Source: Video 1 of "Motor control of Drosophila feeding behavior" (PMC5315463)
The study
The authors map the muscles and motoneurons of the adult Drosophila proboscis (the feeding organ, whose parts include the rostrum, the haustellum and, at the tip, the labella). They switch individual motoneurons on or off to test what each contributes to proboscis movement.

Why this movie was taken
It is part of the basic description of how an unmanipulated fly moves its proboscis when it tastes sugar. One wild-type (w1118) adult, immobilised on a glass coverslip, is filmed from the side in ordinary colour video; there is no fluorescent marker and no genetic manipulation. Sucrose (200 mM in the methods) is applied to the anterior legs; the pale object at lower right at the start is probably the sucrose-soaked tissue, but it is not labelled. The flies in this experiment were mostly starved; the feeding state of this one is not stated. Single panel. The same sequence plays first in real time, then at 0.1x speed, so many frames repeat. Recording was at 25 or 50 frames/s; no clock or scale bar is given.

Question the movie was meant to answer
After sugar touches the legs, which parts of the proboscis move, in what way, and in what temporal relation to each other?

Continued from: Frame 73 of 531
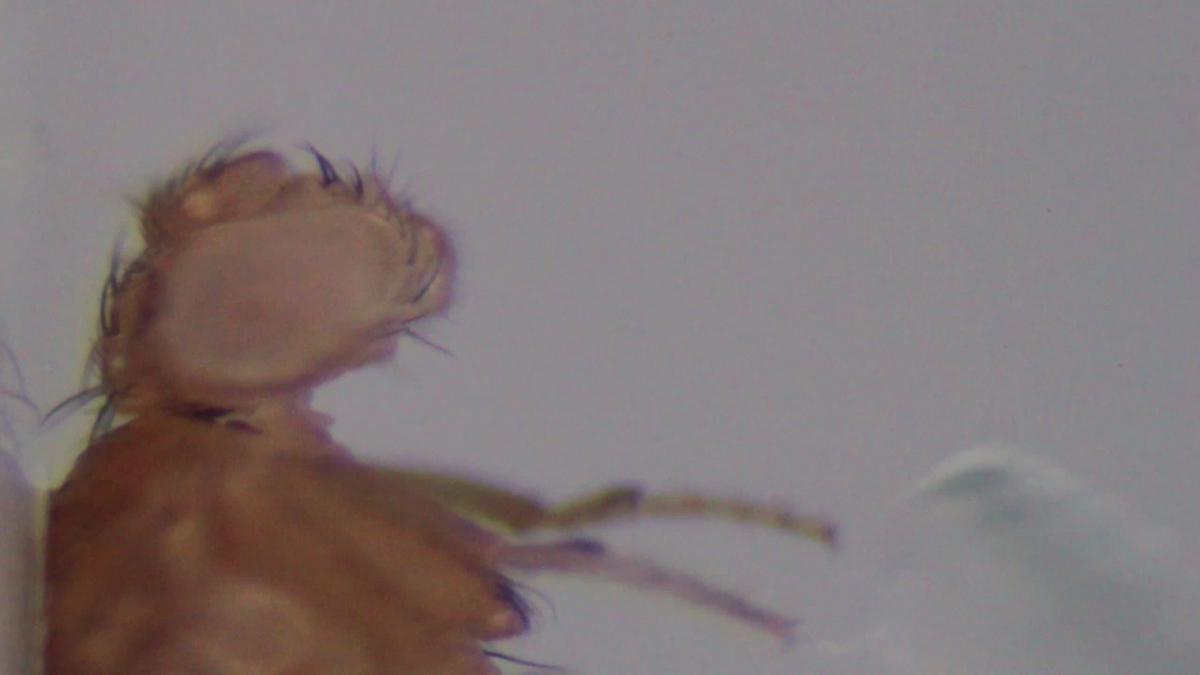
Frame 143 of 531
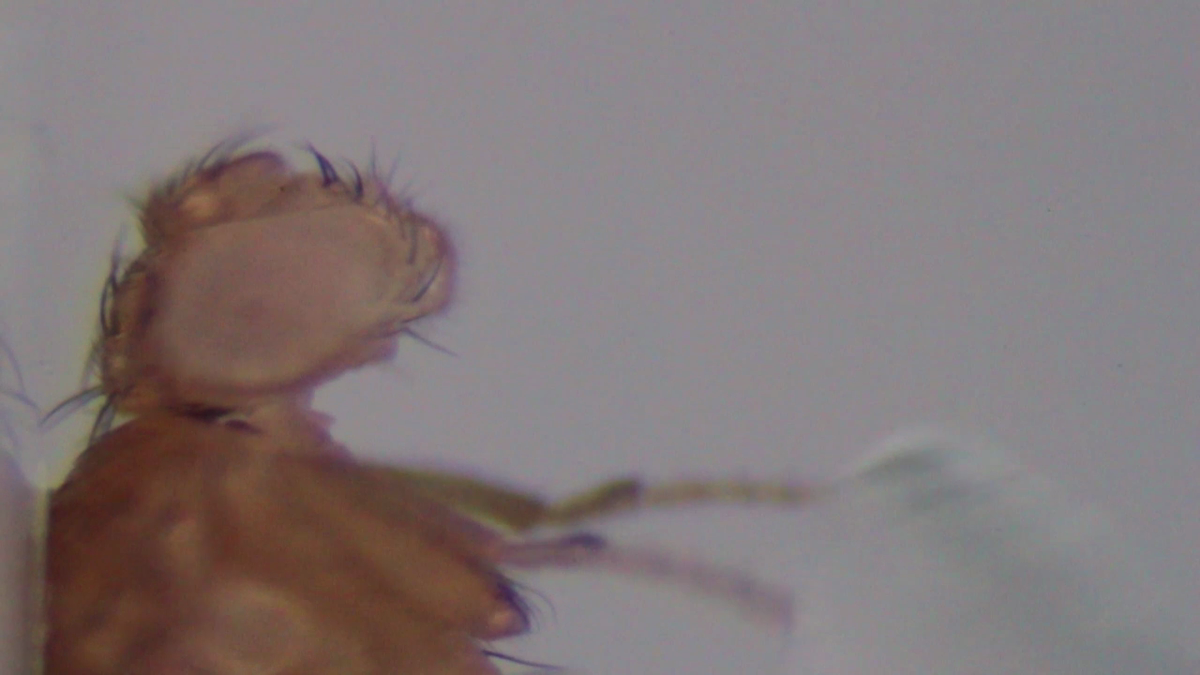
The fly's leg taste bristles are now being brought onto the sucrose, but the proboscis is still folded: the head's underside and its bristles keep their outline throughout, so no extension muscle has yet moved a joint. This is the sensory phase of the reflex. If sugar has reached the tarsal neurons, their signal has not yet become visible movement.

As the object advances, the tarsus closer to the head lifts and shifts slightly back toward the body before the two visibly meet, either through active leg movement or because a clear wet edge pushes it. By frame 143 the object has moved back a little and both tarsi have swung outward after it, with the headward one straightened against its edge. This probably reflects wet adhesion, supporting the earlier "pulled along" reading.

The object's faint margin lies beside the other, nearer tarsus from early in the replay, so that leg may have met sugar first, and the contact-to-extension lag is only approximate.

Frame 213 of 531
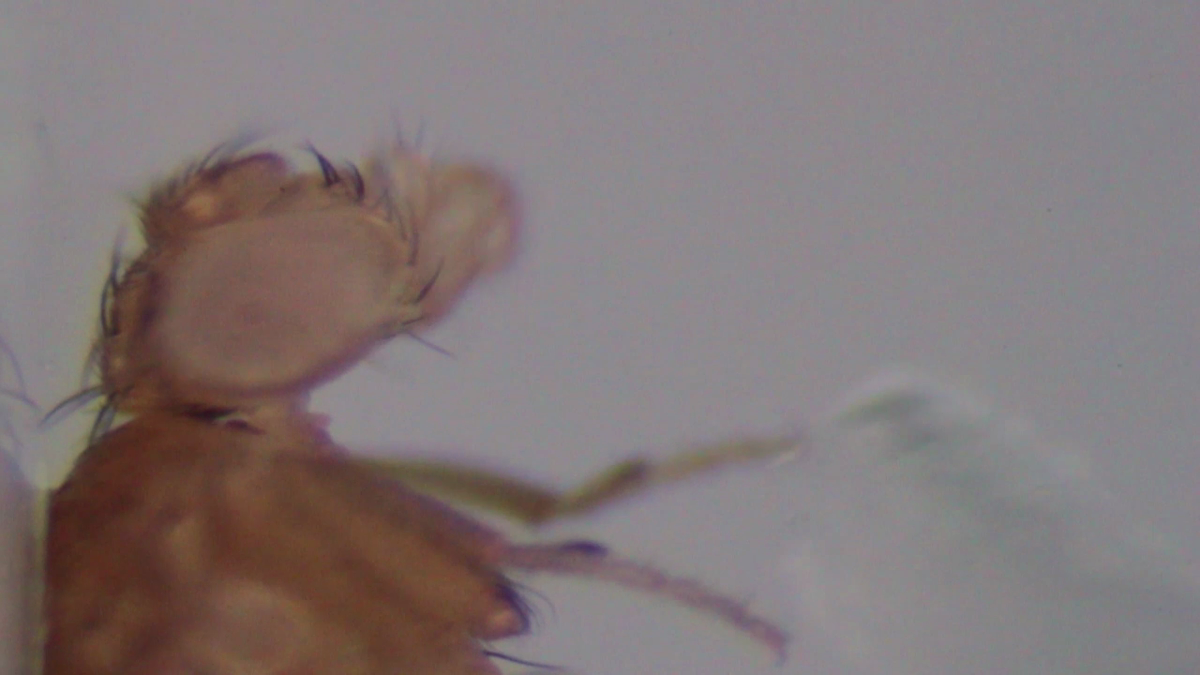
The rostrum now begins to swing out, turning the leg's sugar signal into movement. The proboscis keeps its folded outline through about frame 161; its outer margin then bulges barely at frames 162-171, clearly by 172-181, and faster from 192 to 213, while the eye and neck stay in place. Rostrum protractors are therefore probably building force against a folded chain before it accelerates. By frame 213 bristles, probably on the palp, have shifted toward the face, and the head's stepped underside has become a smooth slope. The haustellum and labella still travel as a compact, rounded mass, so the rostrum probably leads clearly, although slight early haustellum opening could be hidden.

The headward tarsus stays at the object's clear wet edge, tilting slightly toward the head as the object shifts, so its sugar-sensing neurons can probably still be stimulated as extension begins. Counted in recorded images, the first movement comes only two or three images after the visible contact, or roughly 0.04-0.12 s at 25-50 images/s.

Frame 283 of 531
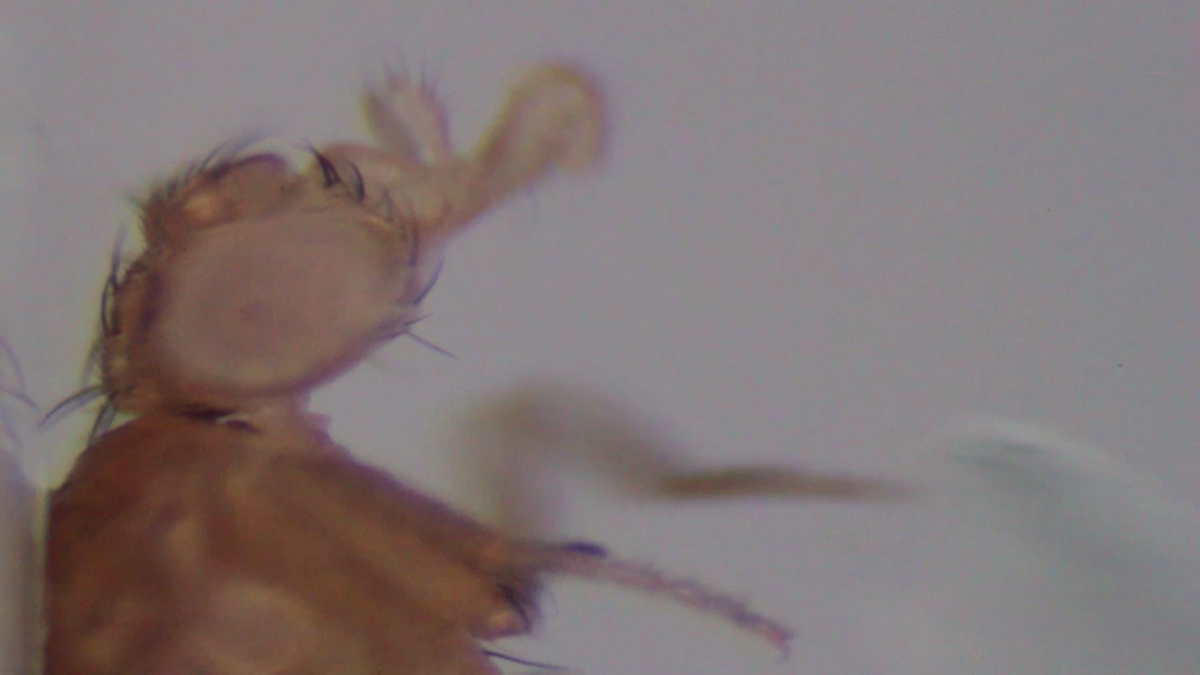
The chain now opens from base to tip, with strong overlap. The rostrum swings fast toward the face through about frame 260, carrying the palp up and clear of the head, and then continues more slowly. The haustellum is already separating from the palp by frame 236, so its opening begins during the rostrum's fast phase. From about frame 260 the palp tip shifts little, while the haustellum tilts away from it and the tip moves outward. Rostrum protractors probably dominate first, with haustellum extensors taking over more of the motion; muscle 9 itself can also extend the haustellum (PMC7316511). The labella remain a rounded tip, so most of their extension comes later.

The headward tarsus stays at the wet edge until at least frame 271, so sugar can probably still drive the reflex through most of this phase. By frame 283 the leg's proximal part and knee blur while its distal segments stay sharp and point to the receding object. That suggests lifting of the femur with a still-adhering tarsus, though the receding object's pull could contribute.

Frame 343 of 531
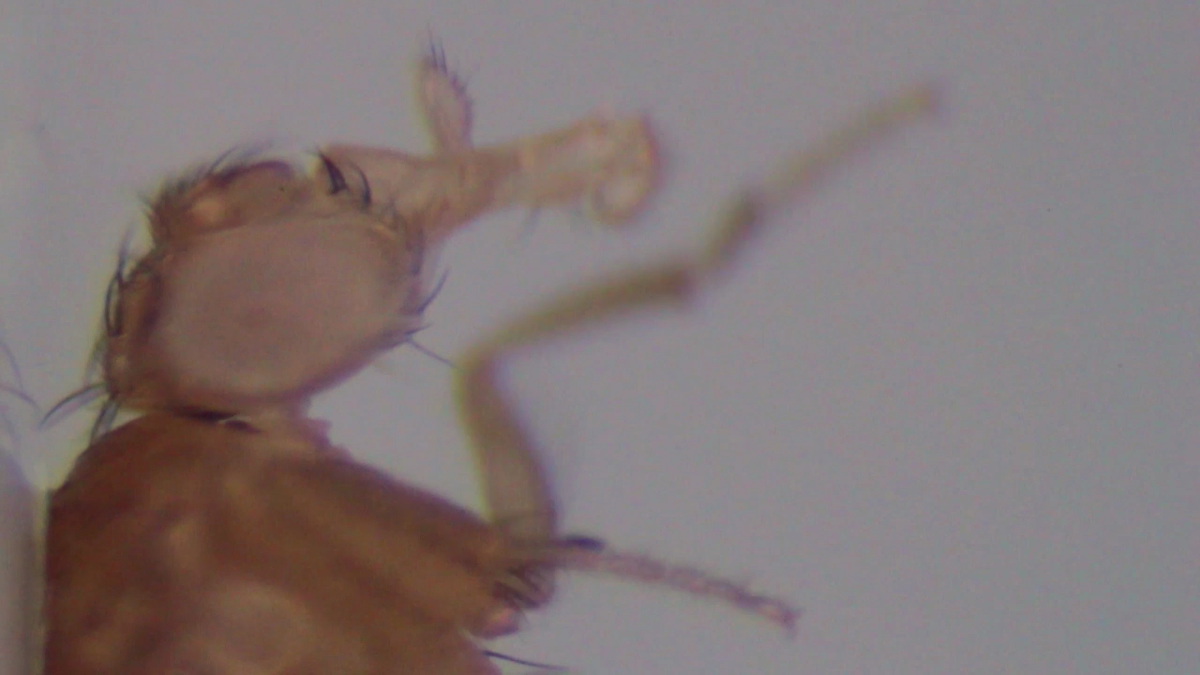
The proboscis now nears full extension, with all its joints still moving. The haustellum swings until it points nearly straight out, slowing by frames 333-343, which fits continued extension at its joint with the rostrum. The rostrum itself is still protracting slowly, because its face-side edge rises and flattens; the palp tilts from leaning toward the face to almost upright, opposite to the rostrum edge's turn, so it partly moves on its own base. The head also begins a small forward nod, of about 2°. From about frame 303 the labella change from a rounded tip to a lobe curled toward the legs, and by frame 343 a corner starts to show on the palp side. Labellar unfolding therefore probably starts during the haustellum swing, rather than waiting for it to end.

The foreleg stretches after the receding object through frame 313, its femur leaning outward and knee opening, then snaps back around the blended frame 323 and nearly stops by 343. This fits release of an adhering tarsus. The proboscis moves smoothly through the recoil, so leg tension is probably not driving it. Sugar may have stayed on the tarsus through most of this extension.

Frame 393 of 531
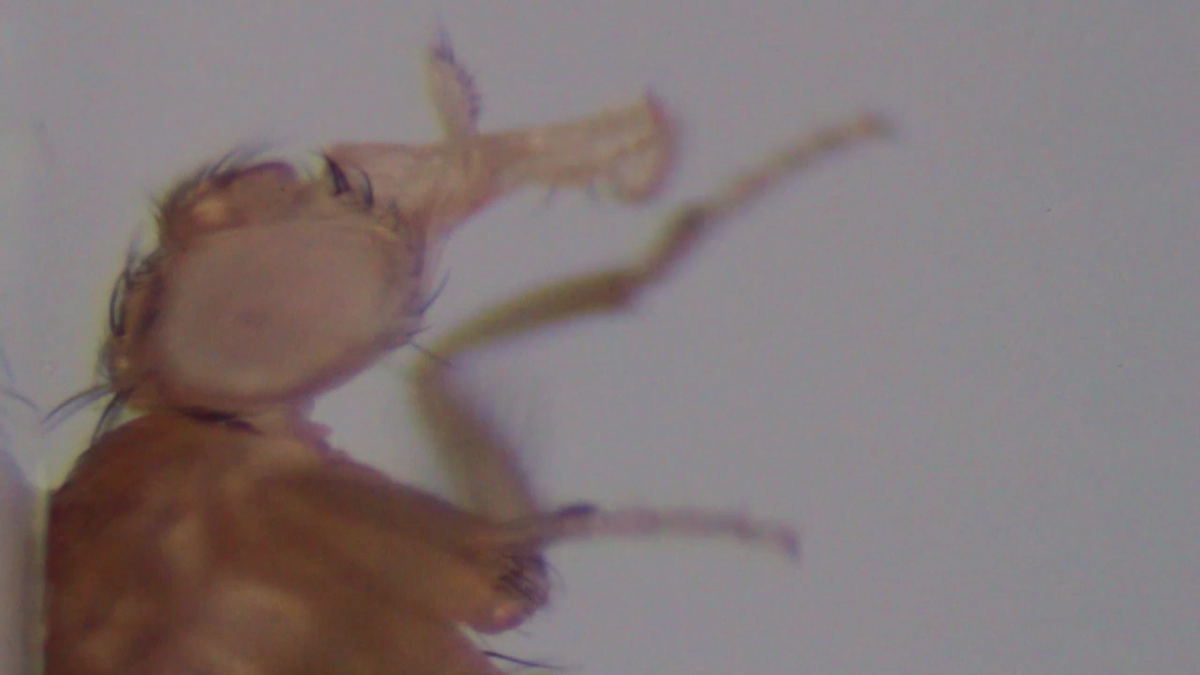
The labella now uncurl while the more proximal joints make only small adjustments. The palp-side corner, just visible at about frame 343, sharpens through frames 352-371, and by frame 393 the tip has a blunt, flared outer face, though the leg-side edge remains rounded. The labellar face has turned little and is no longer than before, so labellar extension is probably still incomplete, and spreading of the lobes remains hidden in side view.

The haustellum shifts slightly toward the palp side, and the rostrum's face-side edge straightens, turning by several degrees relative to a head that has hardly moved. Protractors are probably adding a last small rotation.

The foreleg's tarsus drifts slowly away from the labella through about frame 376, its distal segments then blur at 385, and by 393 the femur has begun drawing the leg back as another tarsus lifts. The labella change before this quicker withdrawal and without visible leg contact, so leg pull probably does not cause their opening. Separate leg and labellar motor commands fit better.

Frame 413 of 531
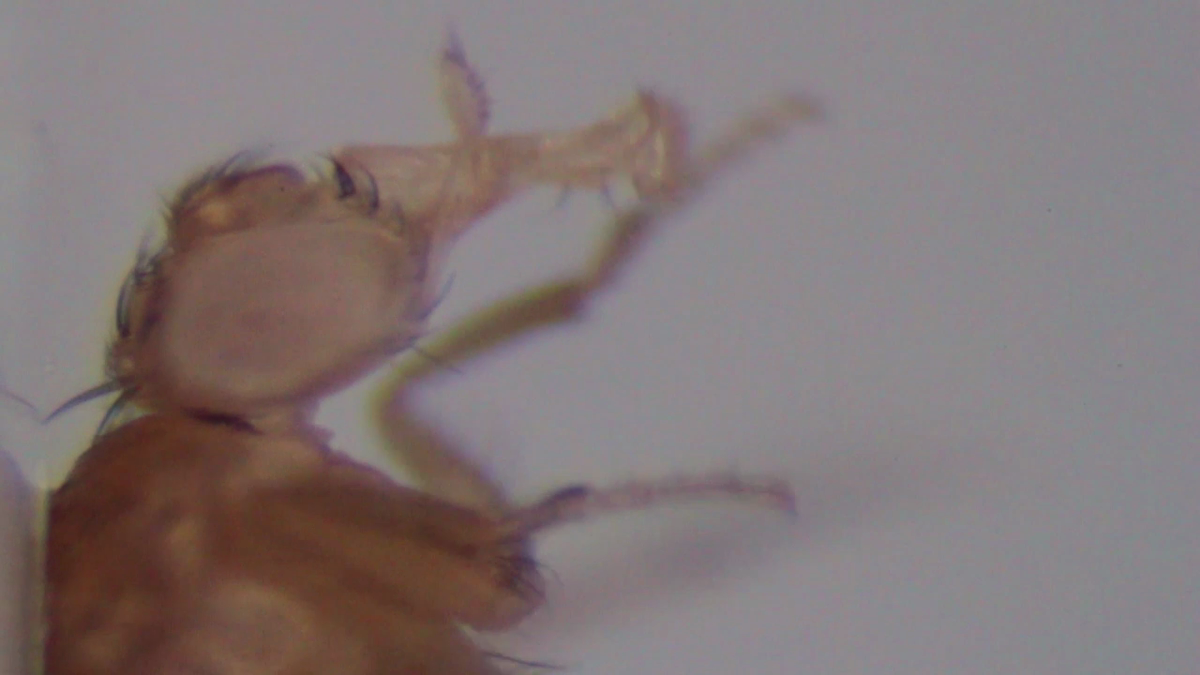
The labella keep opening while the rostrum and haustellum hold their angles. The palp-side corner flares back toward the haustellum and the tip's face squares off, consistent with continued labellar extension. The palp and labella shift outward about as far as the head does, so no further rostrum swing is needed to explain that movement. The flare is already present at frame 403, before the foreleg overlaps the tip at 413, which again argues against the leg pushing the labella open. At 413 the leg hides part of the lower lobe, so spreading remains unproven.

The foreleg draws back in two similar steps, its proximal segment rotating toward the neck with only slight closing at the sharp bend. The steps are replayed recordings held for about ten frames each, not pauses, so my slow-motion timings resolve only to one original image (20-40 ms).

Another tarsus lifts, and by 413 a faint smear shows a further leg, probably a midleg, sweeping quickly. Searching or struggling is therefore spreading to more legs while the proboscis command persists.

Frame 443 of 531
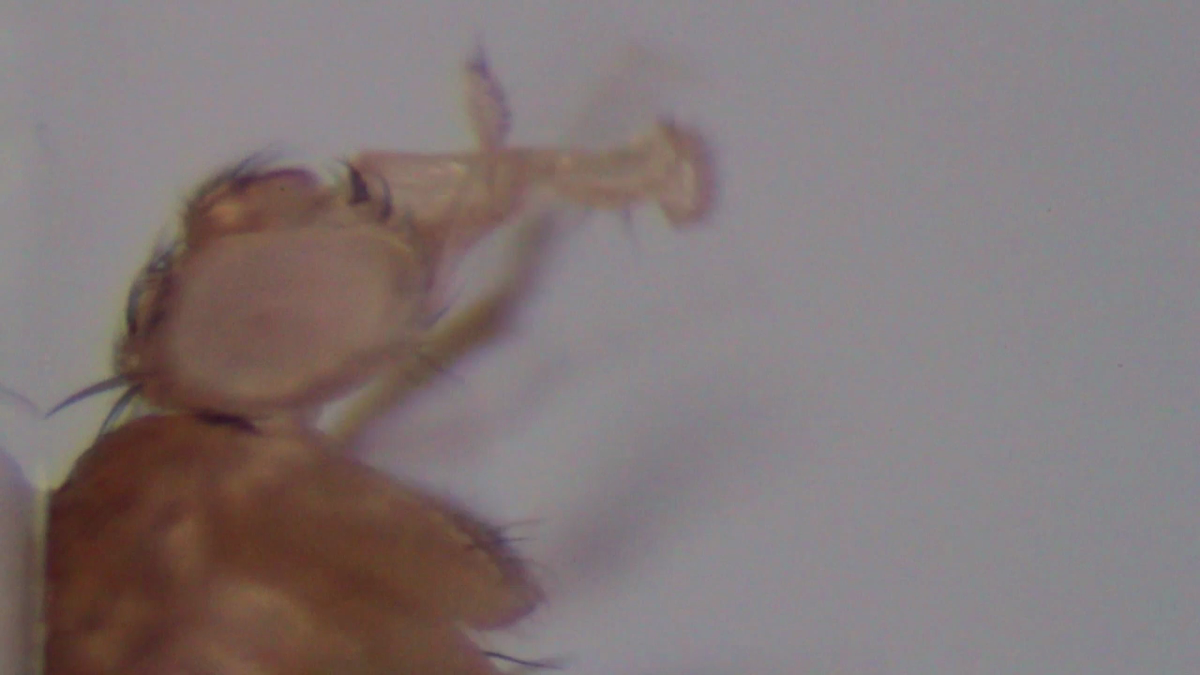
The fly nods its head forward on the neck and carries the extended proboscis with it. The head turns by nearly 3°, mostly at frame 443, while the thorax stays still. Because the labella lie far from the neck, this small turn is enough to move them outward and toward the legs. Relative to the head they hardly drop at all, so the haustellum's apparent tilt toward the legs needs little change at its joint with the rostrum, apart from perhaps a few degrees at frame 423.

The labella emerge from behind the foreleg's overlap with both corners flared. Their face is no longer than at 413 but has turned further toward the palp side relative to the head, so labellar extension is still proceeding; lobe spreading remains unresolved.

The farther foreleg draws back behind the haustellum, its tarsus blurring out on the palp side by 443. Another foreleg lifts ever faster, with its image blending successive positions, and a further limb also sweeps. Leg and proboscis outputs thus still look separable, and the nod could serve the reach or belong to the same struggle as the legs.

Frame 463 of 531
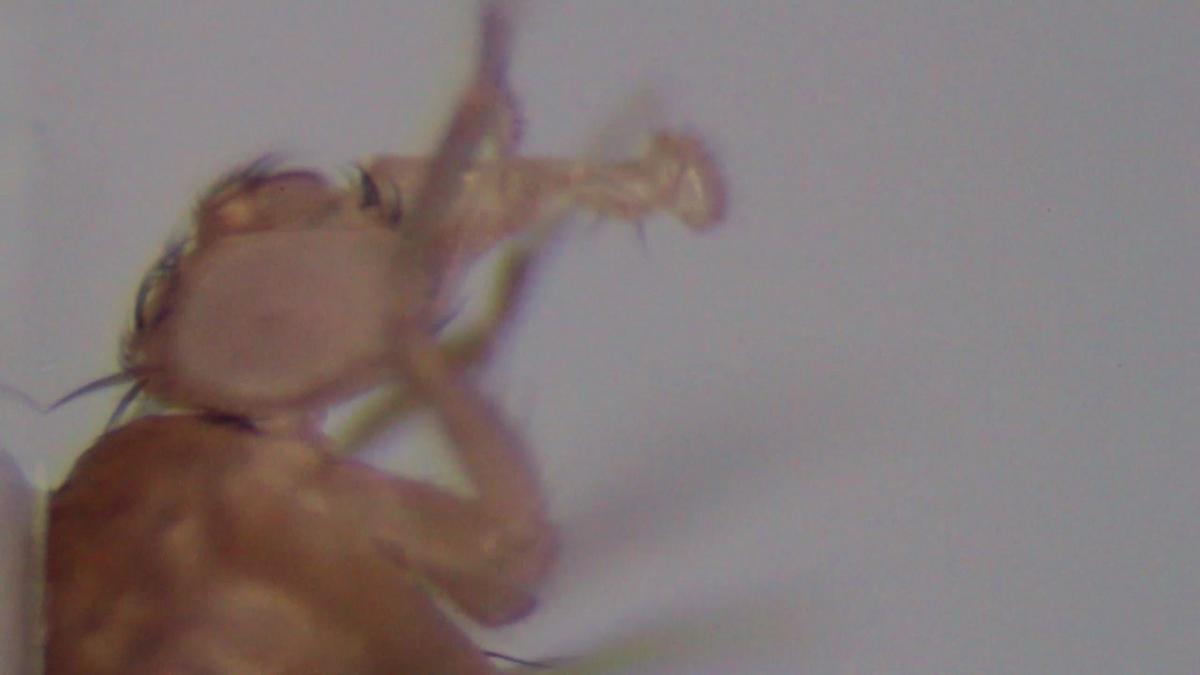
The fly completes its head nod while the labella make their last clear extension. The head turns by nearly 2° more, and this accounts for the proboscis drifting outward and toward the legs at frames 453-463; relative to the head, the haustellum does not drop. The labellar face turns by roughly 10-15° the other way, its leg-side corner moving outward, without broadening. This fits continued labellar extension, perhaps by the labellar muscle called muscle 6 in other work (PMC7316511), rather than further opening at the rostrum-haustellum joint.

The nearer foreleg sweeps in from below, appearing as a smear across the rostrum at 453. By 463 it is clearly folded, its femur doubled back toward the head and its distal segments crossing the rostrum and palp.

The farther foreleg sharpens as it slows near its turning point at 453, then tilts outward again. The forelegs reverse and cross the proboscis without shifting it relative to the head, so a push or pull by either is not evident. The smooth reversal suggests active leg control, whether searching or struggling.

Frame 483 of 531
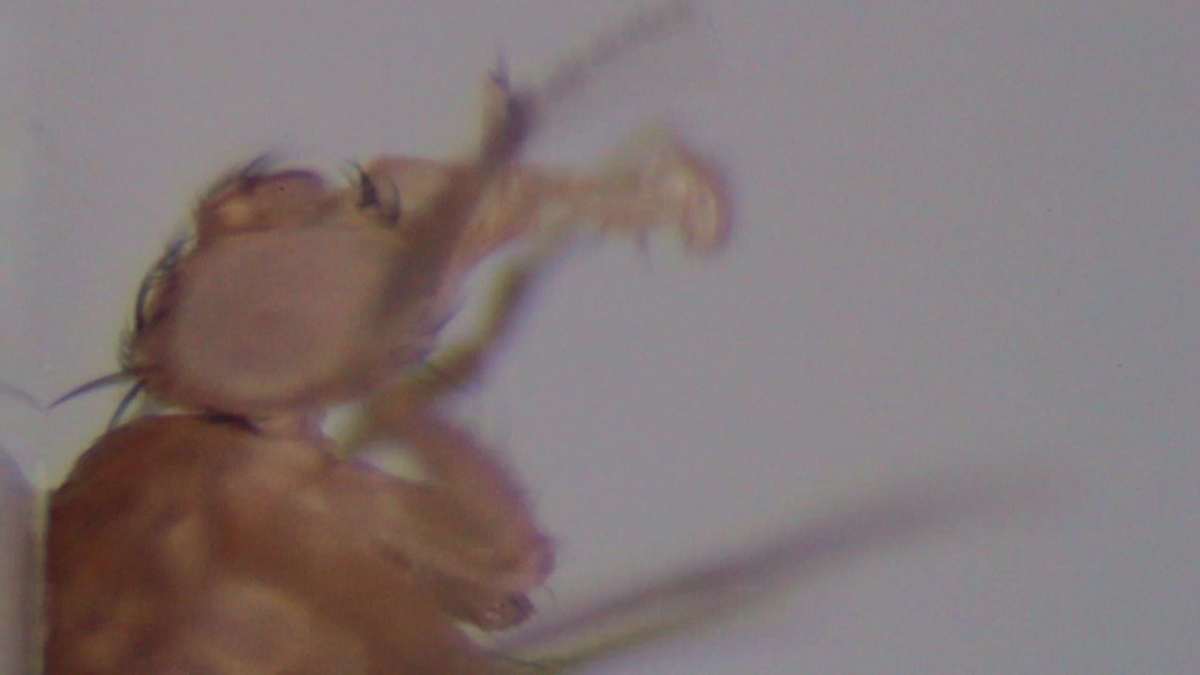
The fly's haustellum now begins to swing toward the legs on its own account. At frame 473 the whole proboscis still moves with the head, which reaches the limit of its nod; by 483 the head has started to lift slightly, yet the labella drop legward and blur, while reach and rostrum edge barely change. This places the motion mainly at the rostrum-haustellum joint, where extensors may be opening it further. It is a break from a posture held steady relative to the head, rather than the continuation of a drift.

The nearer foreleg folds its femur tighter against the proximal segment, while its distal part tilts outward and exposes the palp. Its blurred tarsus stays visibly separate from the labella, arguing against a push at the tip, but the leg still crosses the proboscis base, so leverage there remains possible. The farther foreleg tilts only slightly outward and blurs the palp-side labellar corner, so labellar closing cannot be judged. A midleg sweeps away from the head and sharpens as it slows, still on its own timing.

